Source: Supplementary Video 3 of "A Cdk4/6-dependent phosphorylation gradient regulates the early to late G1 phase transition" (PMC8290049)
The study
The authors use gene editing to tag endogenous proteins in hTERT-RPE1 cells (immortalised human retinal pigmented epithelial cells), then follow single cells by time-lapse microscopy to study how they pass through G1 phase and enter the cell cycle, and what the cyclin-dependent kinases and Rb do in it.

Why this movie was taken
It is part of testing the reporter line. Cells were transfected with siRNA against Rb (retinoblastoma protein); companion movies show non-targeting control siRNA and Cdk2 siRNA. Red is p27-mCherry, the endogenous Cdk inhibitor p27, which is normally degraded in a cell cycle-dependent way. Green is H2B-eGFP, endogenous histone H2B, which marks the nuclear DNA and is made in step with DNA replication. The two channels are overlaid in a single panel. According to the text, recording began 36 h after transfection and lasted 48 h. The paper gives frame intervals of 10 or 20 min in general, but not which was used here. No clock or scale bar is printed.

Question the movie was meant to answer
How do the p27 and H2B signals, and the division of the cells, behave over time after Rb siRNA transfection?

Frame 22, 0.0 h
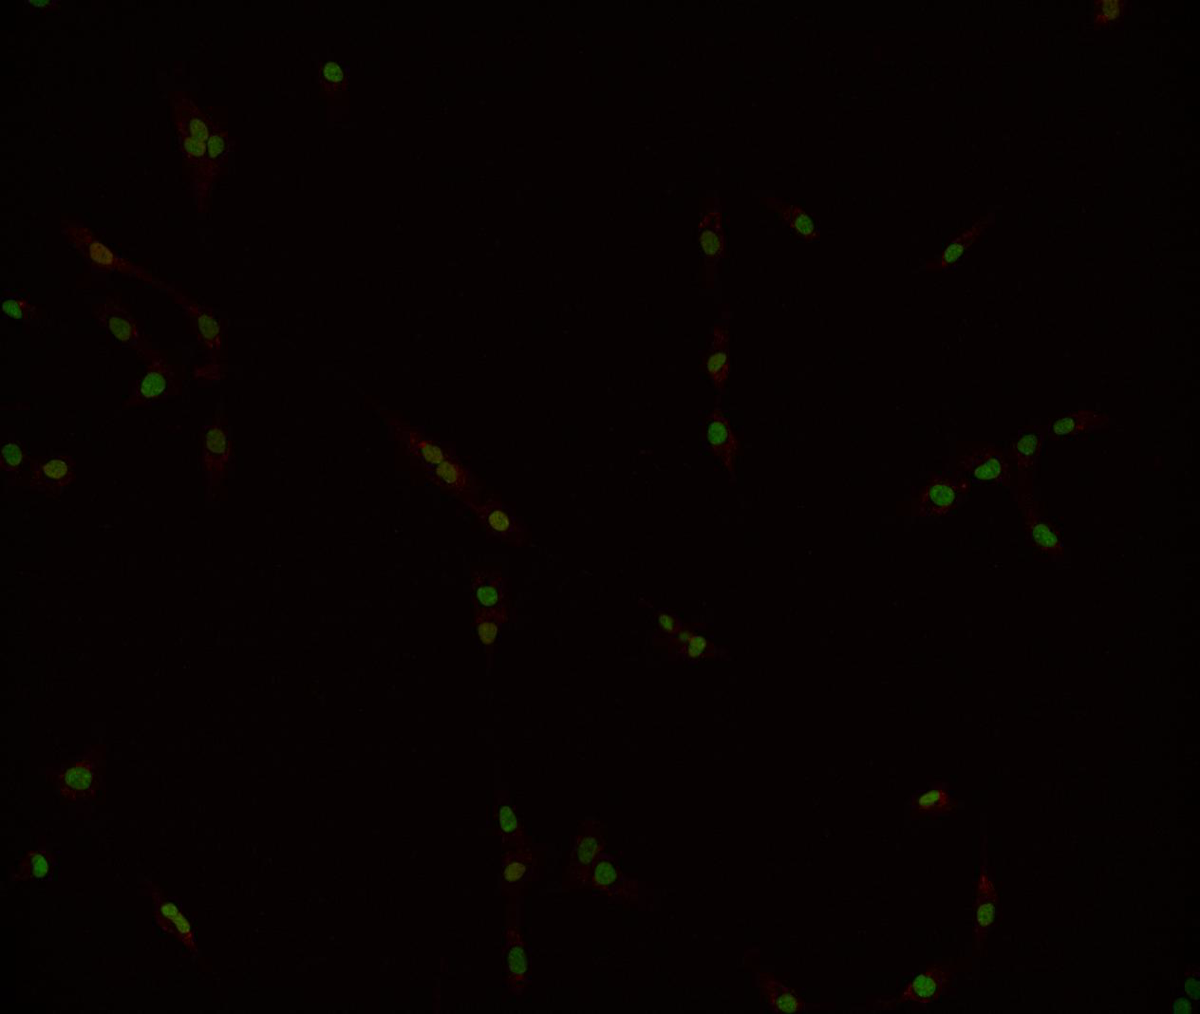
These are sparse, proliferating retinal epithelial cells, and the question is what sets their passage from G1 into S phase. In normal cells, Rb holds E2F transcription factors in check until cyclin-dependent kinases phosphorylate it. E2F then drives genes such as cyclin E, and active Cdk2 marks its own inhibitor, p27, for SCF-Skp2 degradation. A nucleus should therefore carry p27 in G1 and lose it around S-phase entry, while H2B accumulates as DNA is copied and is shared between the daughters at mitosis. Rb depletion removes a brake on E2F, and in other work Rb also helps stabilise p27, so p27 might fall earlier and division continue, unless the related proteins p107 and p130 compensate.

At this point, 36 h or somewhat more after transfection, the roughly 45 cells are out of step with one another. Some nuclei hold clear p27 with dimmer H2B, which fits G1, while others have strong H2B and little nuclear p27, probably S or G2. Fainter signal in the p27 channel around nuclei could be cytoplasmic p27 or autofluorescence. Several closely paired nuclei of matching brightness may be recent sisters or the two nuclei of one binucleate cell, but no condensed mitotic chromosomes are evident. The frame cannot show how completely Rb has been lost.

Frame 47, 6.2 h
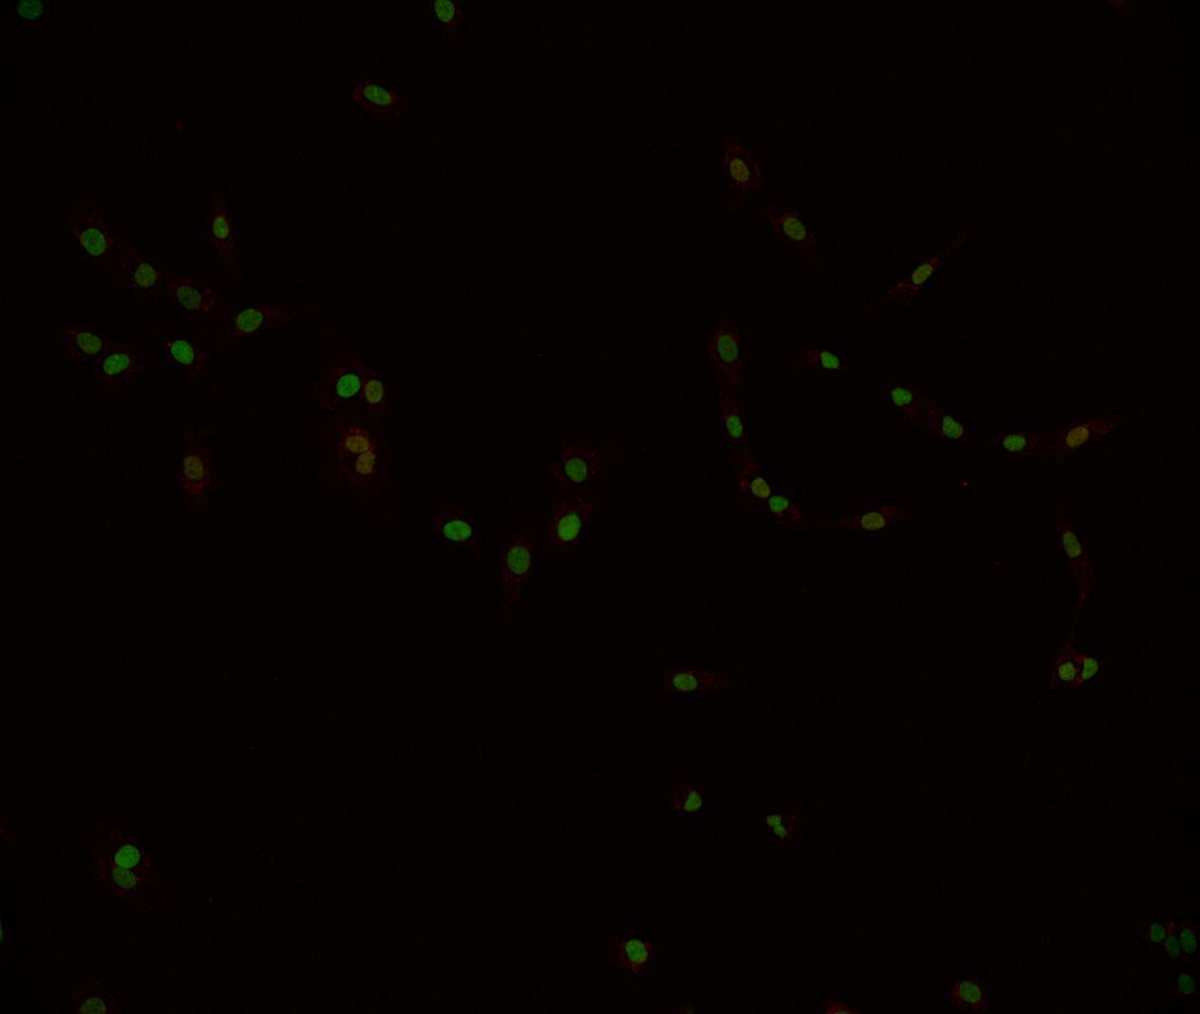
Despite Rb siRNA, the cells are still cycling: some cross into S phase while others complete mitosis. In the centre, one nucleus that held clear p27 at first loses it between about 3 and 6 h, its p27-to-H2B ratio falling from 0.8 to 0.3 while its H2B rises by about 40%. This fits Skp2-driven p27 degradation once Cdk2 is active, with new histone made alongside DNA. Its neighbours change independently, so the population remains asynchronous.

Mitosis is caught directly. A cell at left has two separated chromatin plates at 2.7 h, a cell right of centre goes from a plate to anaphase between 2.7 and 3.0 h, and three more cells, including one in the lower centre, separate their chromatin between 4.9 and 5.4 h. Their small, bright daughter nuclei then begin to expand. The field now holds nearly 50 nuclei, though migration in and out contributes to that rise.

One matched pair is probably a single binucleate cell: its nuclei have stayed pressed together for six hours, and their p27-to-H2B ratio has risen rather than fallen. Division therefore continues, but without a control no rate effect can be judged.

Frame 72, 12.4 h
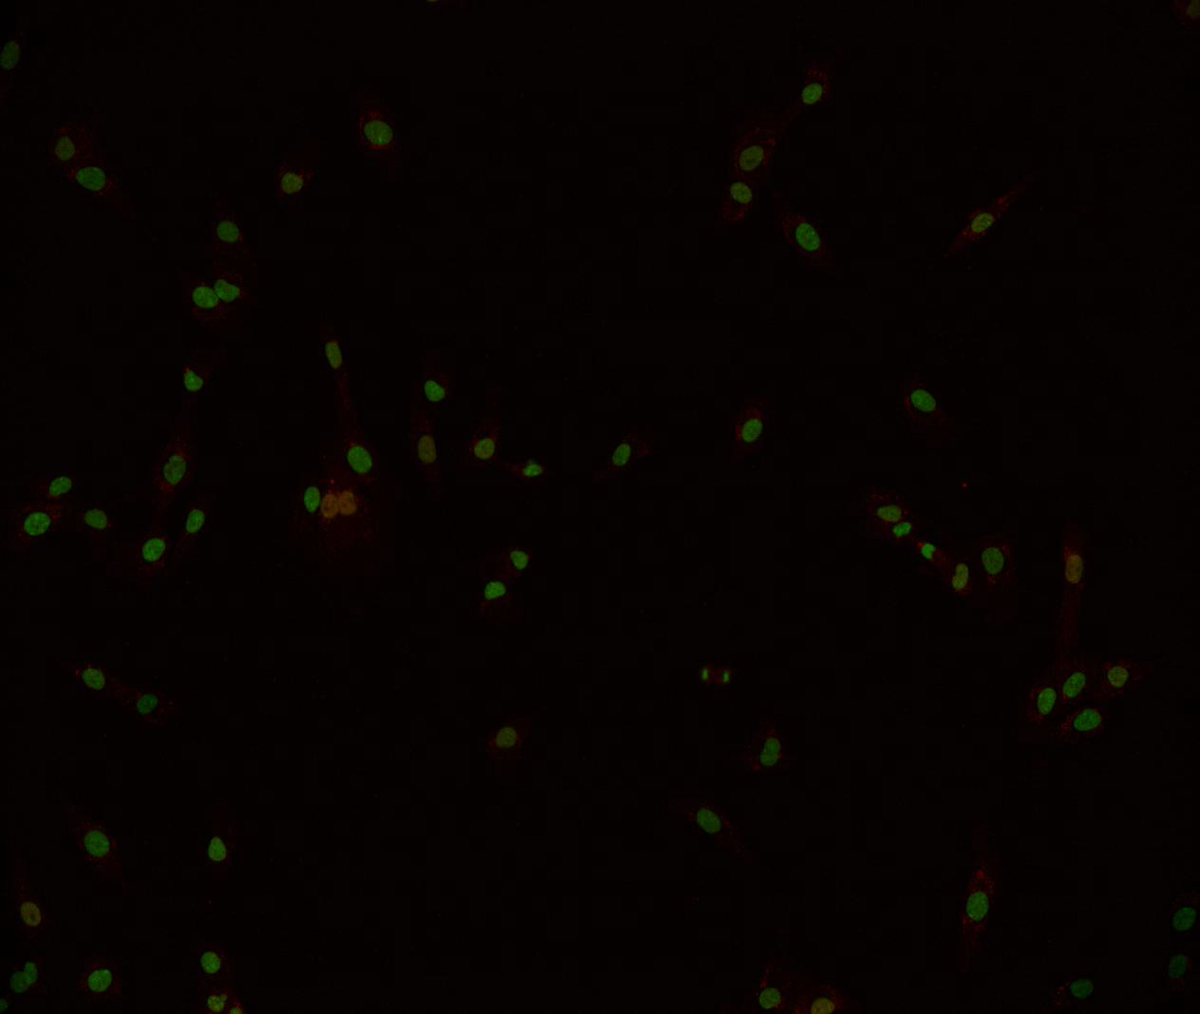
Division carries on strongly, now with several mitoses close together. In the upper-left group, nuclei with bright H2B and little p27, as expected in G2, give way near 10.4 h to several compact chromatin plates and separating pairs. Within about an hour, small daughter nuclei have re-formed there. At 12.4 h a central cell, whose H2B had stayed bright with little nuclear p27 for hours, is in anaphase, its two chromatin plates facing each other. The p27-channel signal between them is probably cytoplasm concentrated by rounding, or autofluorescence.

Most of the new daughters still show little p27 after one to two hours, perhaps because p27 takes time to rebuild in G1, or because they retain Cdk2 activity. The field now holds over 60 nuclei, and the visible mitoses account for part of that rise.

The p27-high pair has stayed together for 12 hours within what looks like one broad cytoplasm, which strengthens the binucleate reading, and its p27-to-H2B ratio has kept rising, from about 1.2 to 1.8. Rb siRNA has therefore neither blocked mitosis nor stopped this cell from accumulating p27, which may be holding it in G1.

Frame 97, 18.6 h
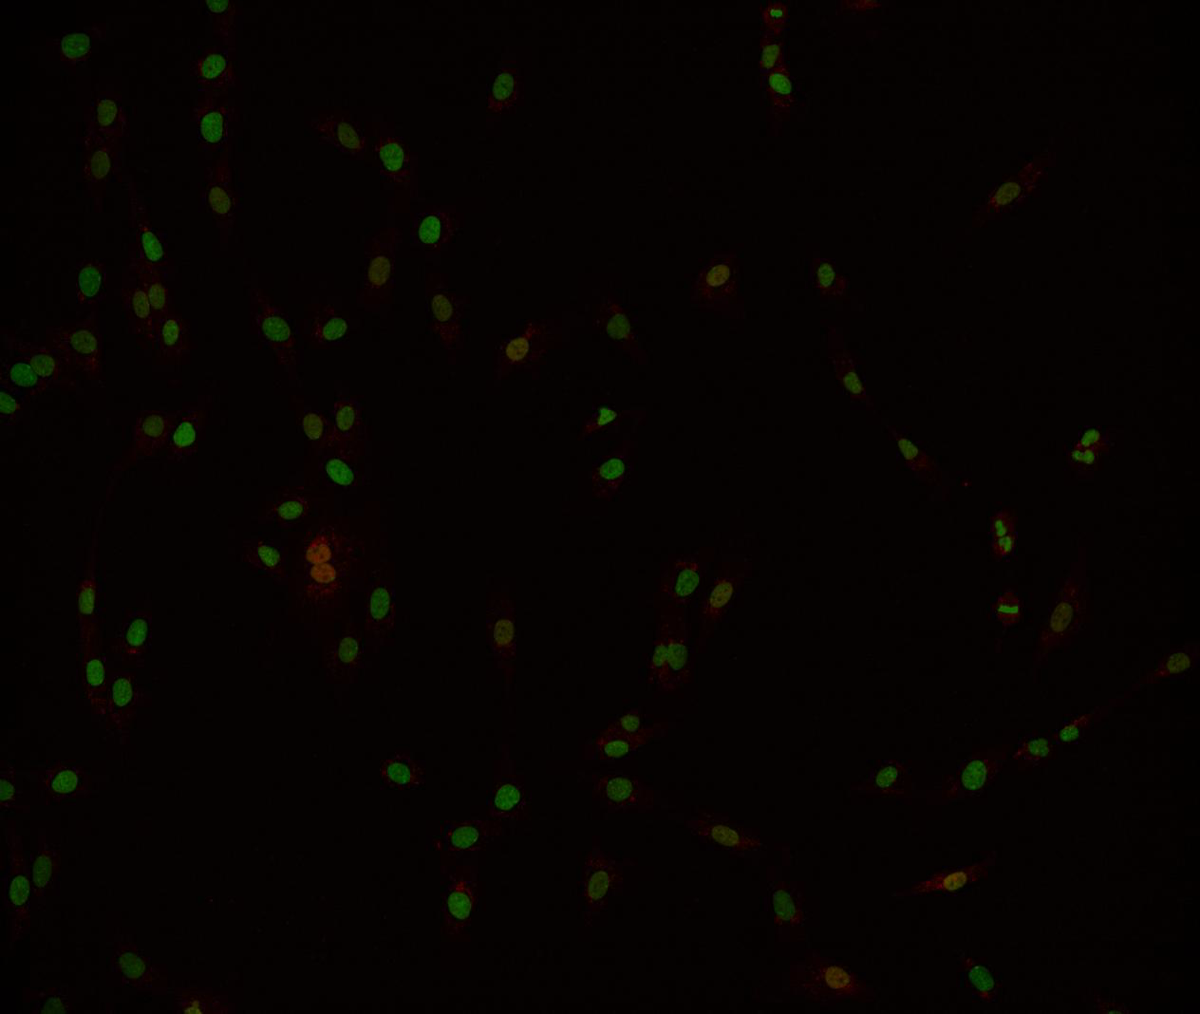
Proliferation continues along two visible routes: cells low in p27 reach mitosis, while others hold p27 in what is probably G1. Toward the right edge, three cells with large, H2B-bright, p27-poor nuclei at 17.6 h reach or pass mitosis within the hour. One now has a metaphase plate, one has separated chromatin masses, and the third shows compact lobes that could be new daughters or a missegregated set.

Two adjacent cells at the upper centre show the contrast. One has a plate at 16.1 h and has split by 16.3 h, and its daughters quickly move apart, while its undivided neighbour's p27-to-H2B ratio rises from about 0.6 to 1.0 over the interval, so Rb siRNA has not abolished p27 accumulation. Beside the binucleate cell, whose own p27 is still climbing, another cell divides at 17.6 h, suggesting that the pair's p27 reflects its own state.

Not every compact nucleus is mitotic: a central one has stayed small and misshapen for six hours, perhaps after faulty division or damage. The field now holds over 80 nuclei, through division plus migration.

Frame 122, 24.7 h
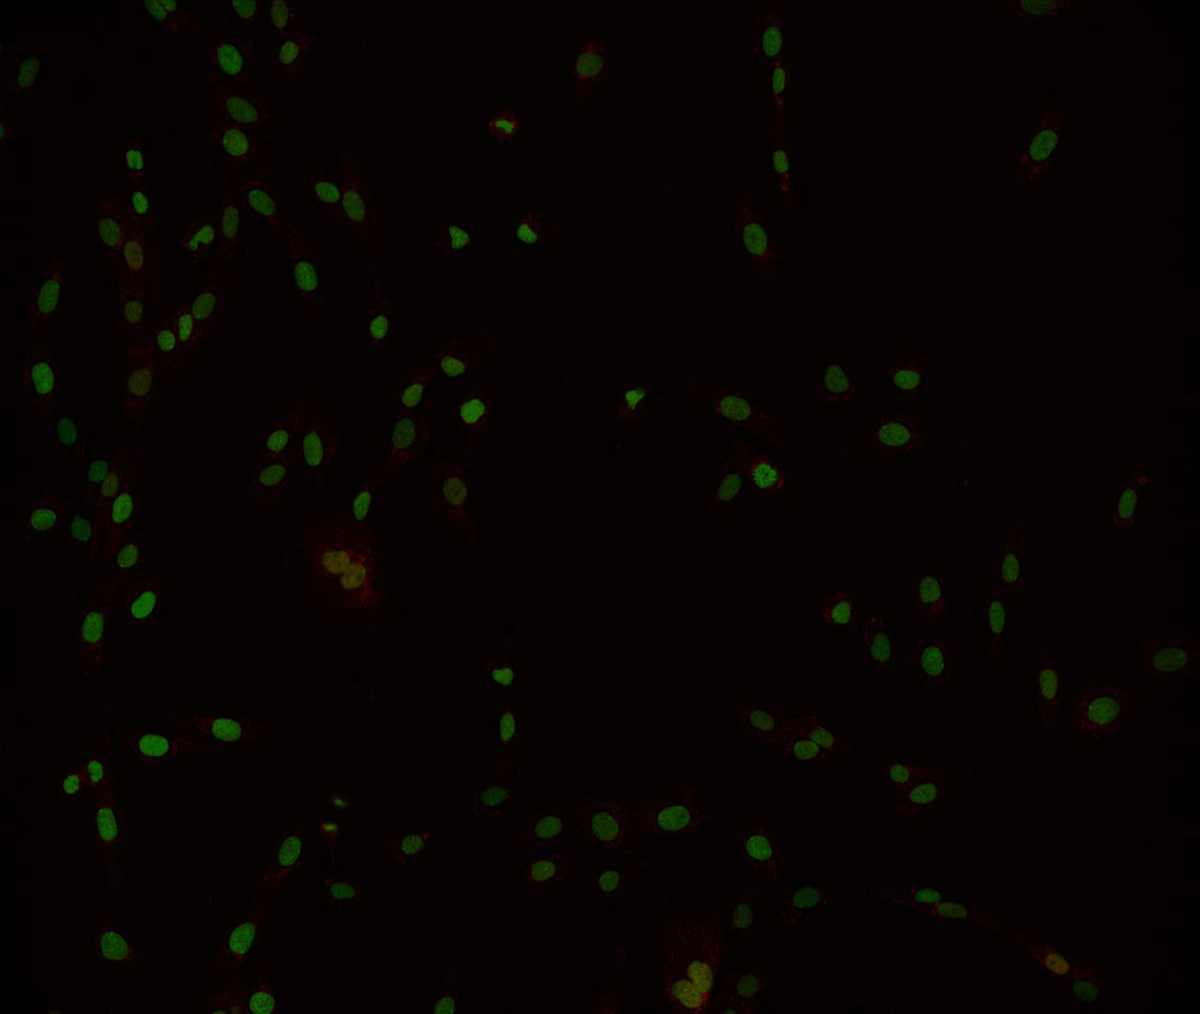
Several cells that held p27 in G1 now lose it and build up H2B, as expected if Skp2-driven degradation accompanies S-phase entry. Two at upper centre and one near the upper right, all with clear p27 at 18.6 h, become p27-poor by 24.7 h as their nuclei enlarge and their summed H2B rises 1.5- to 2.2-fold, close to what a full round of replication would give. Few strongly p27-positive nuclei remain.

Other cells finish the cycle. One at upper centre, p27-poor and H2B-bright throughout, reaches a metaphase-like plate at 24.7 h; near the centre, a second has clumped, condensing chromatin. Anaphases recur between 20.5 and 23.8 h, and daughter nuclei re-form within about an hour. The ambiguous right-edge lobes at 18.6 h seem to have moved apart as daughters, making missegregation less likely.

The binucleate cell, after accumulating p27 until about 22 h, now loses it quickly: its p27-to-H2B ratio halves by 24.5 h while its nuclei enlarge and its summed H2B rises about 1.7-fold. Its apparent arrest was therefore probably a long G1, now ending in S phase in both nuclei together. Continued cycling fits Rb loss, but without the control it cannot be credited to it.

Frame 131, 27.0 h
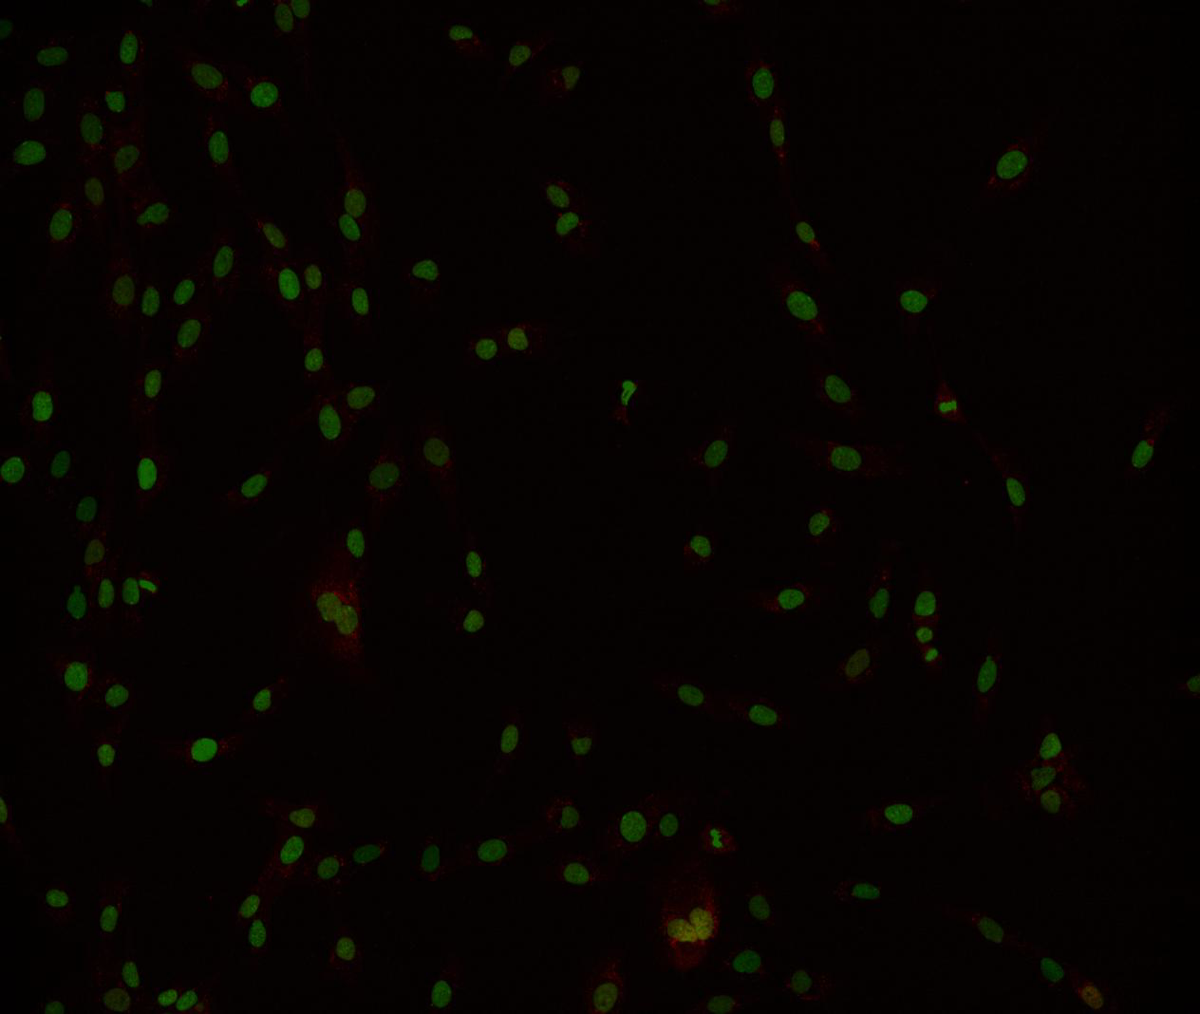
A burst of mitoses runs through this interval, as expected when many cells that lost p27 earlier reach the end of G2 together. Three H2B-bright, p27-poor neighbours at lower left still have interphase nuclei at 25.0 h but are all in anaphase by 25.5 h, and their daughters re-form nuclei by about 26 h. That speed suggests abrupt Cdk1-cyclin B activation, then APC/C-driven chromatid separation; their close timing may reflect shared ancestry or chance.

The two cells flagged at 24.7 h, one in metaphase and one with condensing chromatin, both separate their chromatin by 25.0 h, confirming that they were committed to division. Fresh mitotic figures at 27.0 h, at left, lower centre and right of centre, come from H2B-bright cells, and the field now holds well over 100 nuclei, partly through migration.

Two binucleate cells are in view and behave differently. The one at left goes on losing nuclear p27, its ratio to H2B falling from about 1.1 to 0.65, while its summed H2B climbs to roughly twice its level before the fall, as expected if both nuclei replicate together. The lower one stays p27-high, as does a lower-right cell. The misshapen central nucleus still does not divide, so damage remains likelier than mitosis.

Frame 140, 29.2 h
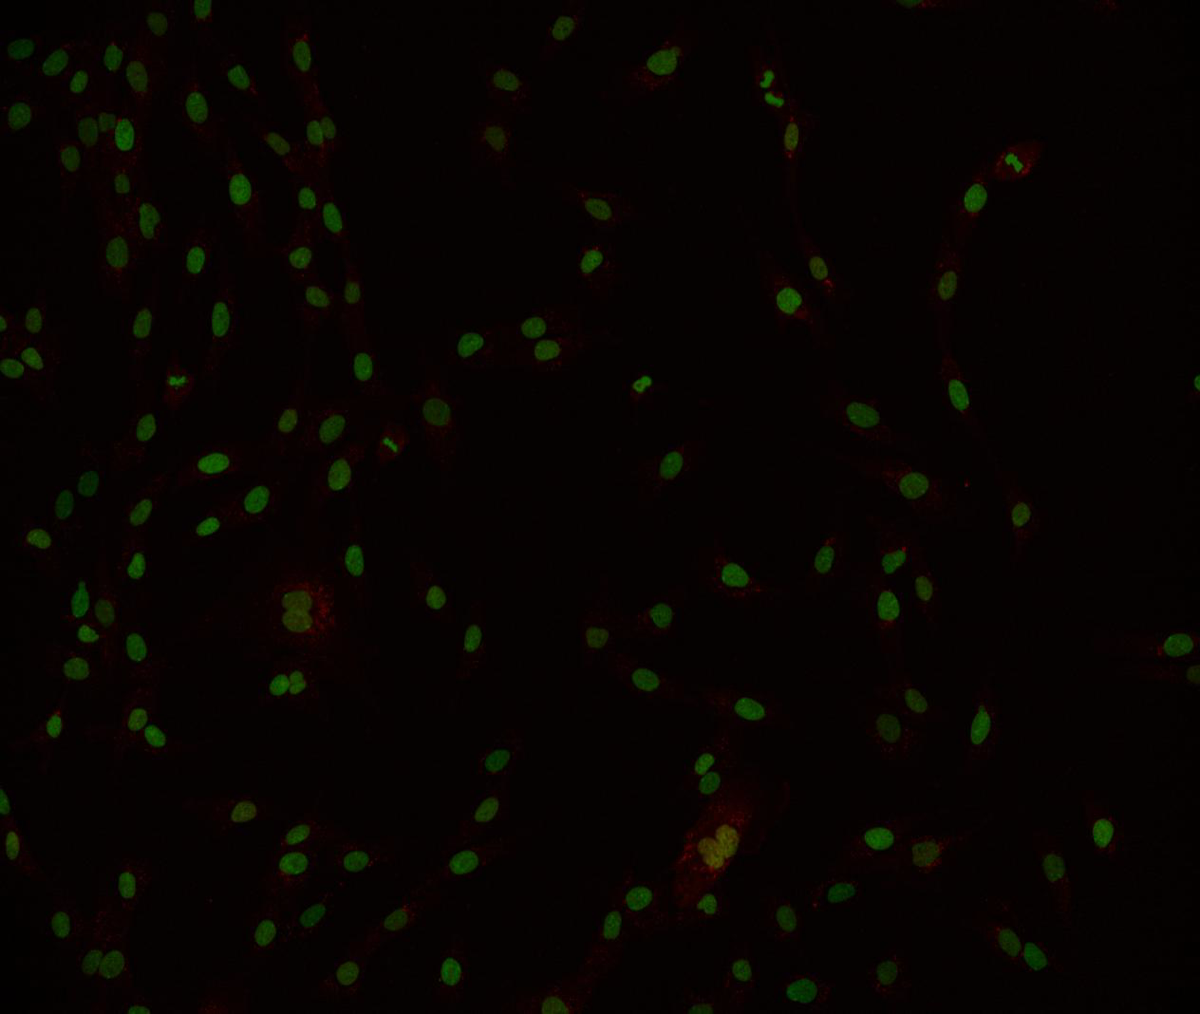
The wave of mitoses continues, with several cells taking only 30 to 60 minutes from chromosome alignment to re-formed nuclei. In the left-hand group, two H2B-bright, p27-poor cells still in interphase at 27.0 h have metaphase plates by 27.5 h and are in anaphase by 27.7 h, and small daughter nuclei have re-formed by about 28.5 h. At 29.2 h two more plates have appeared in that group, and a large upper-right cell, H2B-bright and undivided throughout, has condensed its chromosomes.

Some daughters may regain p27 quickly. The plate seen right of centre at 27.0 h splits by 27.5 h, and the nuclei that are probably its daughters move to either side of an H2B-bright neighbour, showing a higher p27-to-H2B ratio than it by 29.2 h. Halved H2B would raise that ratio even without new p27, so renewed accumulation in G1 is only likely.

Both binucleate cells remain undivided, as does the misshapen central nucleus. The left one has stopped losing nuclear p27 and gaining H2B, so it has probably finished S phase and is in G2; the p27-channel signal left beside its nuclei is granular and may be autofluorescence. The lower one keeps much more p27 for its H2B and shows no comparable loss.

